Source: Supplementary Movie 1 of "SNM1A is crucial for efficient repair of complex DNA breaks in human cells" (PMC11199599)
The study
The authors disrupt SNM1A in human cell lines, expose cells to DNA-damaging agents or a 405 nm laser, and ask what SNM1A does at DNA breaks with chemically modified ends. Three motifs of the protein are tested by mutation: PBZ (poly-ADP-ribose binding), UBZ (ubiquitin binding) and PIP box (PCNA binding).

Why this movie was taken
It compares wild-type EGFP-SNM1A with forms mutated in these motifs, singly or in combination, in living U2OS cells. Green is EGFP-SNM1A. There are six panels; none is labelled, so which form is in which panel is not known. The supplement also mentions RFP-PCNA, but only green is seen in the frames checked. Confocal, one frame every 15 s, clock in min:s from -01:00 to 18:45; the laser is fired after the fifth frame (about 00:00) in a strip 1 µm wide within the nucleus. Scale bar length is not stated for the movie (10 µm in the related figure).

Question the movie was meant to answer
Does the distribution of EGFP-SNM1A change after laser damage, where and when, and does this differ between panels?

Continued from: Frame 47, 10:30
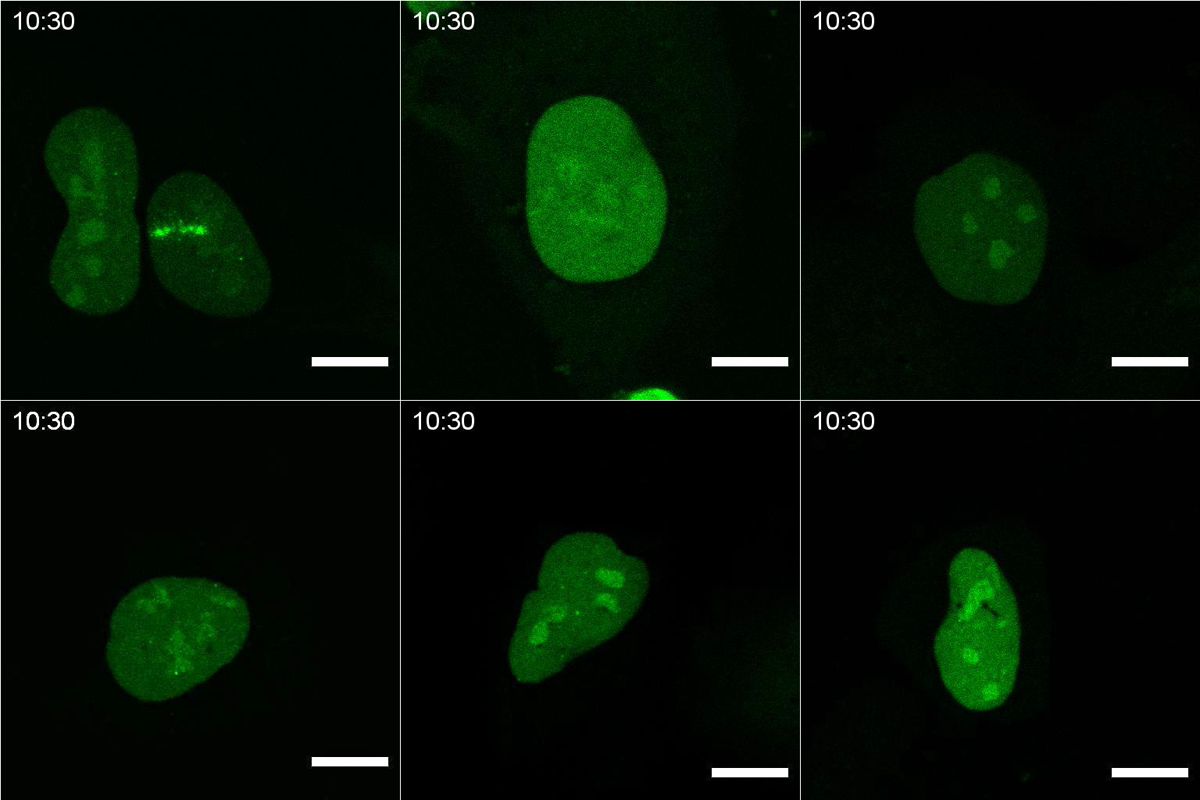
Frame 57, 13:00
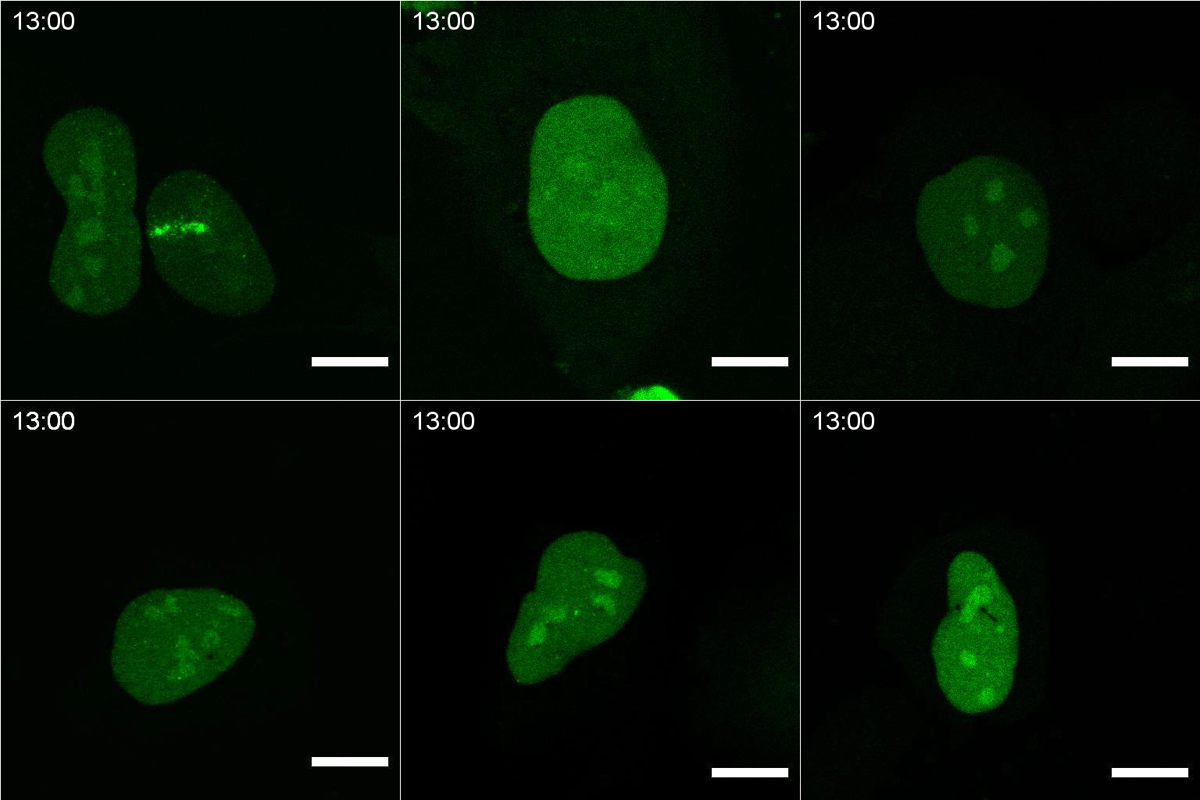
SNM1A stays bound to the damaged chromatin at thirteen minutes, and its build-up is levelling off. In the right-hand nucleus of the top left panel, the stripe gains less than a tenth from 10:30 and flattens by about 12:00. Both the edge and inner stretches hold, and the weaker gap between them fills slightly. The track also broadens a little for the first time, by about a sixth, as signal spreads among the puncta along its sides. Damaged chromatin probably loosens or moves, or SNM1A reaches lesions slightly further out; the change is too small to call spreading into a new domain. Such persistence is probably sustained by unrepaired or still-processing lesions that keep offering binding sites.

The top middle nucleus keeps a thinning line through the interval, patchy at 13:00 but still above the nucleoplasm on either side. Its extra signal has fallen by about two-fifths from the peak, faster than its free pool dims, so net release continues.

The other four nuclei remain stripeless while their bodies persist. The bottom left nucleus shifts slightly with its bodies moving together, so this is movement of the nucleus or cell, not SNM1A redistribution.

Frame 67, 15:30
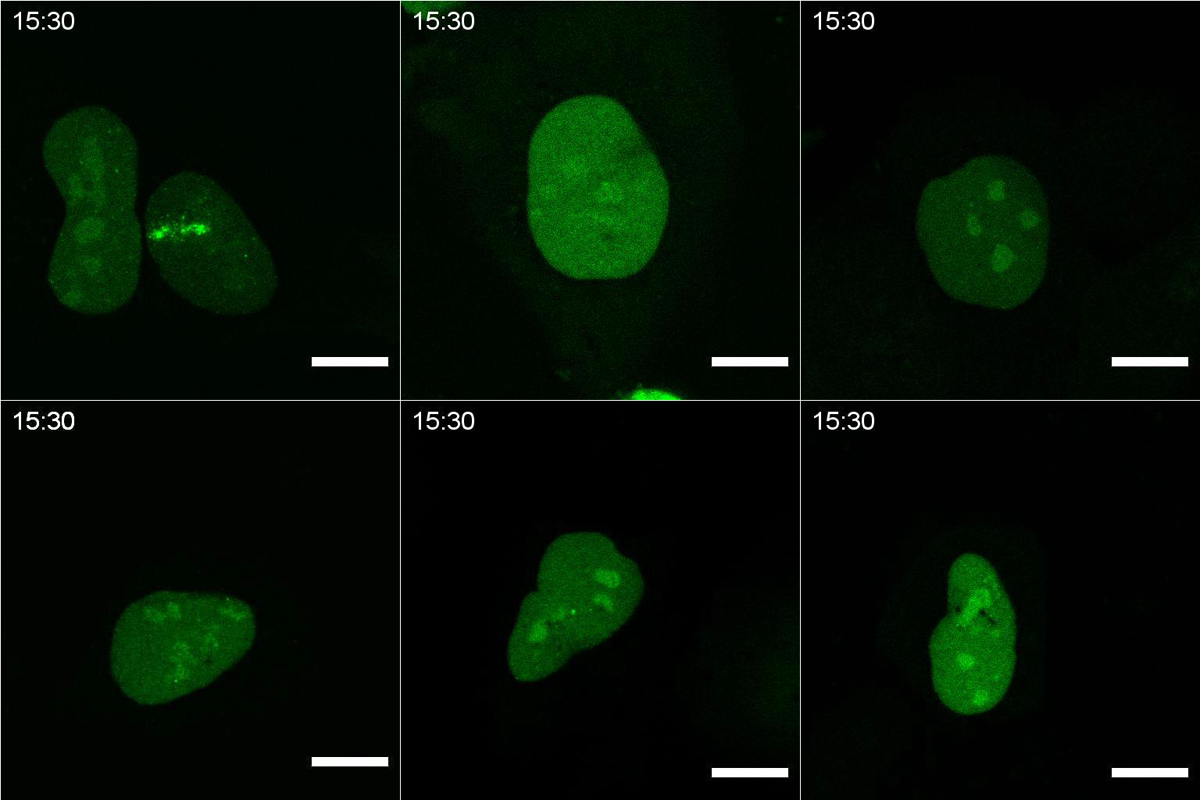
SNM1A remains on the damaged chromatin past fifteen minutes, so this form is still retained long after the early PAR burst known from other work would have subsided. In the right-hand nucleus of the top left panel, the stripe neither gains nor loses measurably from 13:00 and keeps its length, clumps and slightly broadened width. With binding and release balanced, each lesion may still be swapping SNM1A molecules. The bodies and nucleoplasm of this nucleus keep dimming. The unstriped neighbour now dims too, so general bleaching or a focal shift contributes and the loss cannot all be credited to the stripe. The neighbour keeps its bodies and gains no line, so the response remains confined to one nucleus.

The top middle nucleus keeps a weak line at 15:30 in its original place, more broken but still about 15% brighter than the flanking nucleoplasm. Its retention is therefore lasting, though reduced to roughly half of the peak excess.

The other four nuclei still lack a stripe and keep most of their bodies. Slight changes in the outlines of the top right and bottom middle nuclei suggest movement or deformation, not recruitment.

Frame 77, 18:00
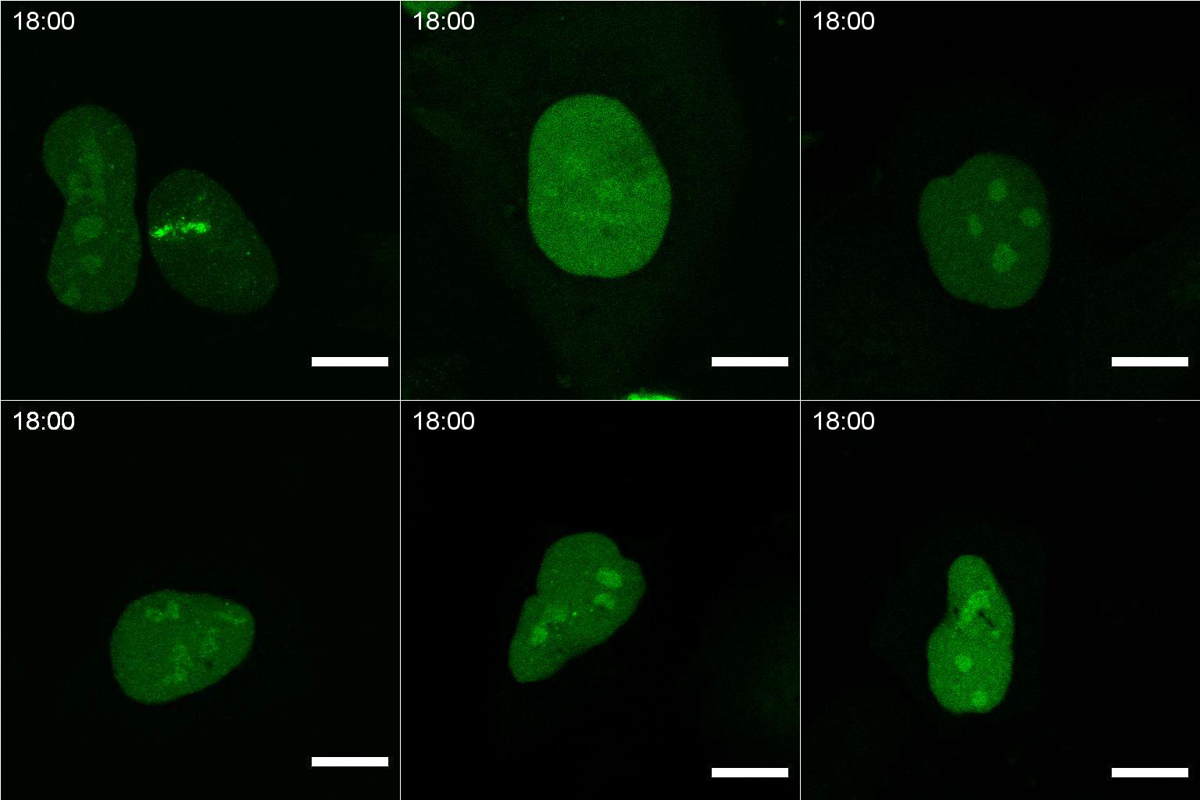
SNM1A is still held on the damaged chromatin at eighteen minutes, with binding and release near balance. In the right-hand nucleus of the top left panel, the stripe keeps its length and total signal, and the weaker gap between its two bright stretches remains. The slightly broadened track and the puncta along it also persist, so lesions along the strip are still presenting binding sites. Its bodies have become faint, and small puncta stand out elsewhere in this nucleus, including one where the uppermost body used to be; whether these are repair sites, replication sites or remnants of bodies is not shown.

The top middle nucleus still has its line below the bodies at 18:00, at about half of the peak excess. It has stayed in the same place without a real gap, so this form binds damage, but loses much of what it gained.

The other four nuclei remain stripeless, and their nucleolus-like bodies stay distinct although somewhat paler against the nucleoplasm. SNM1A is thus present but does not visibly accumulate there, which fits loss of one or more recruitment motifs. With unlabelled panels and one targeted nucleus each, the movie cannot say which motif matters.

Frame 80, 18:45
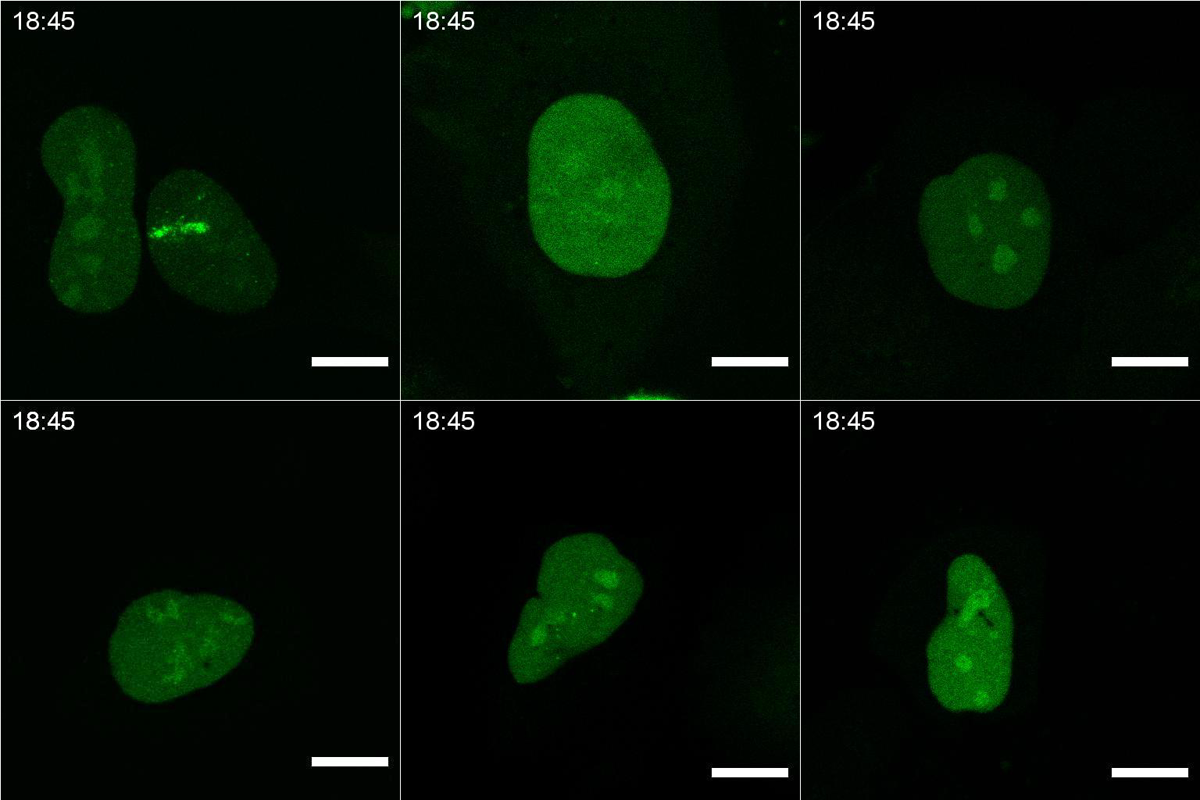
EGFP-SNM1A shows no new redistribution in the last 45 seconds, so the damaged chromatin still holds it when recording ends. In the right-hand nucleus of the top left panel, the clumped stripe keeps its track and brightness and carries roughly a tenth of the nucleus's signal, while its undamaged neighbour remains unstriped. The top middle nucleus's line is patchy but still measurable above the flanking nucleoplasm at 18:45. Puncta in the bottom middle nucleus flicker without forming a line.

Across the movie, the struck nuclei give three outcomes. One builds a strong stripe over about twelve minutes and keeps it. One binds earlier, peaks within about three minutes and then loses about half of its gain. Four show no detectable stripe, although the laser bleached all of them. The strong response probably comes from wild type or a form that keeps the key motifs; the early, fading one could be a form that reaches damage but lacks a retention contact, or could reflect high expression. Neither can be assigned from unlabelled panels.

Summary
SNM1A is a DNA-end-processing nuclease that must find lesions within chromatin; PBZ, UBZ and PIP motifs could guide it. Before damage (-01:00 to 00:00), EGFP-SNM1A fills every nucleus and concentrates in probable nucleoli, a pool available for recruitment. At 00:15 the laser has bleached a broad zone in one nucleus of every panel, removing about a fifth to a quarter of its signal; the remainder evens out by 00:45, suggesting exchange within tens of seconds.

In the right-hand nucleus of the top left panel, SNM1A then binds along the damaged strip. A line emerges by 01:00, grows steeply to about 08:00, levels off near 12:00 and persists to 18:45, broadening only slightly. This outlasts the early PAR burst known from other work, so additional retention signals are plausible. The unbleached neighbour gains no stripe. The top middle nucleus shows a line by 00:45 that peaks by about 03:00 and then loses about half of its excess, without disappearing. The other four nuclei never build a visible stripe.

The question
The movie answers much of it. EGFP-SNM1A does redistribute after damage, to a narrow nuclear track, and the panels differ: slow, strong and lasting in the top left; early, modest and partly lost in the top middle; none detectable in the other four, where any line is at most about a fifth as strong, relative to the local pool, as the top middle's. Comparing 00:00 with 00:15 shows that every panel was hit, so the missing stripes are not missed shots; 03:00, 08:00 and 18:45 separate the responses.

Wild type probably gives the strong response. In the paper's companion movie of EGFP-SNM1A with RFP-PCNA, PCNA reaches the track by about 00:30-00:45 and SNM1A follows at about 03:00, building to the end, much like the top left. Unlabelled panels still prevent assigning any motif. One targeted nucleus per panel, different expression levels and no damage marker in this movie also limit the comparison, and early bleaching may hide rapid, transient binding.

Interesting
First, the two responding nuclei differ in timing as well as strength. In other work PARP activity helps the exonuclease EXO1 arrive and PCNA retains it (PMC6284507). The top middle form may arrive but lack a lasting contact, whereas the top left form gains one. I am confident of the time courses, much less of the cause, since high expression could also lower the contrast. Labelled forms at matched expression, with PARP inhibition or PCNA imaging, would test it.

Second, the nucleolus-like bodies of the striped nucleus fade almost to the nucleoplasm. Its neighbour in the same field keeps its overall brightness to about 10:30, so part of the loss probably follows SNM1A moving to damage. Yet the signal lost from these bodies is too small to supply most of the stripe, and bodies also pale in the neighbour and in stripeless nuclei. Other work describes SNM1A bodies that diminish after irradiation as repair foci increase (PMC7607226), so some of these may not be nucleoli. A nucleolar marker and photoactivated SNM1A would help.

Third, the stripe is clumped from the start, and puncta later gather along its sides. SNM1A may favour clustered or persistent lesions, and damaged chromatin may loosen or move. The clumps and slight broadening are clear, their cause uncertain. Co-imaging chromatin with break markers such as 53BP1, and with PCNA, would separate these possibilities.

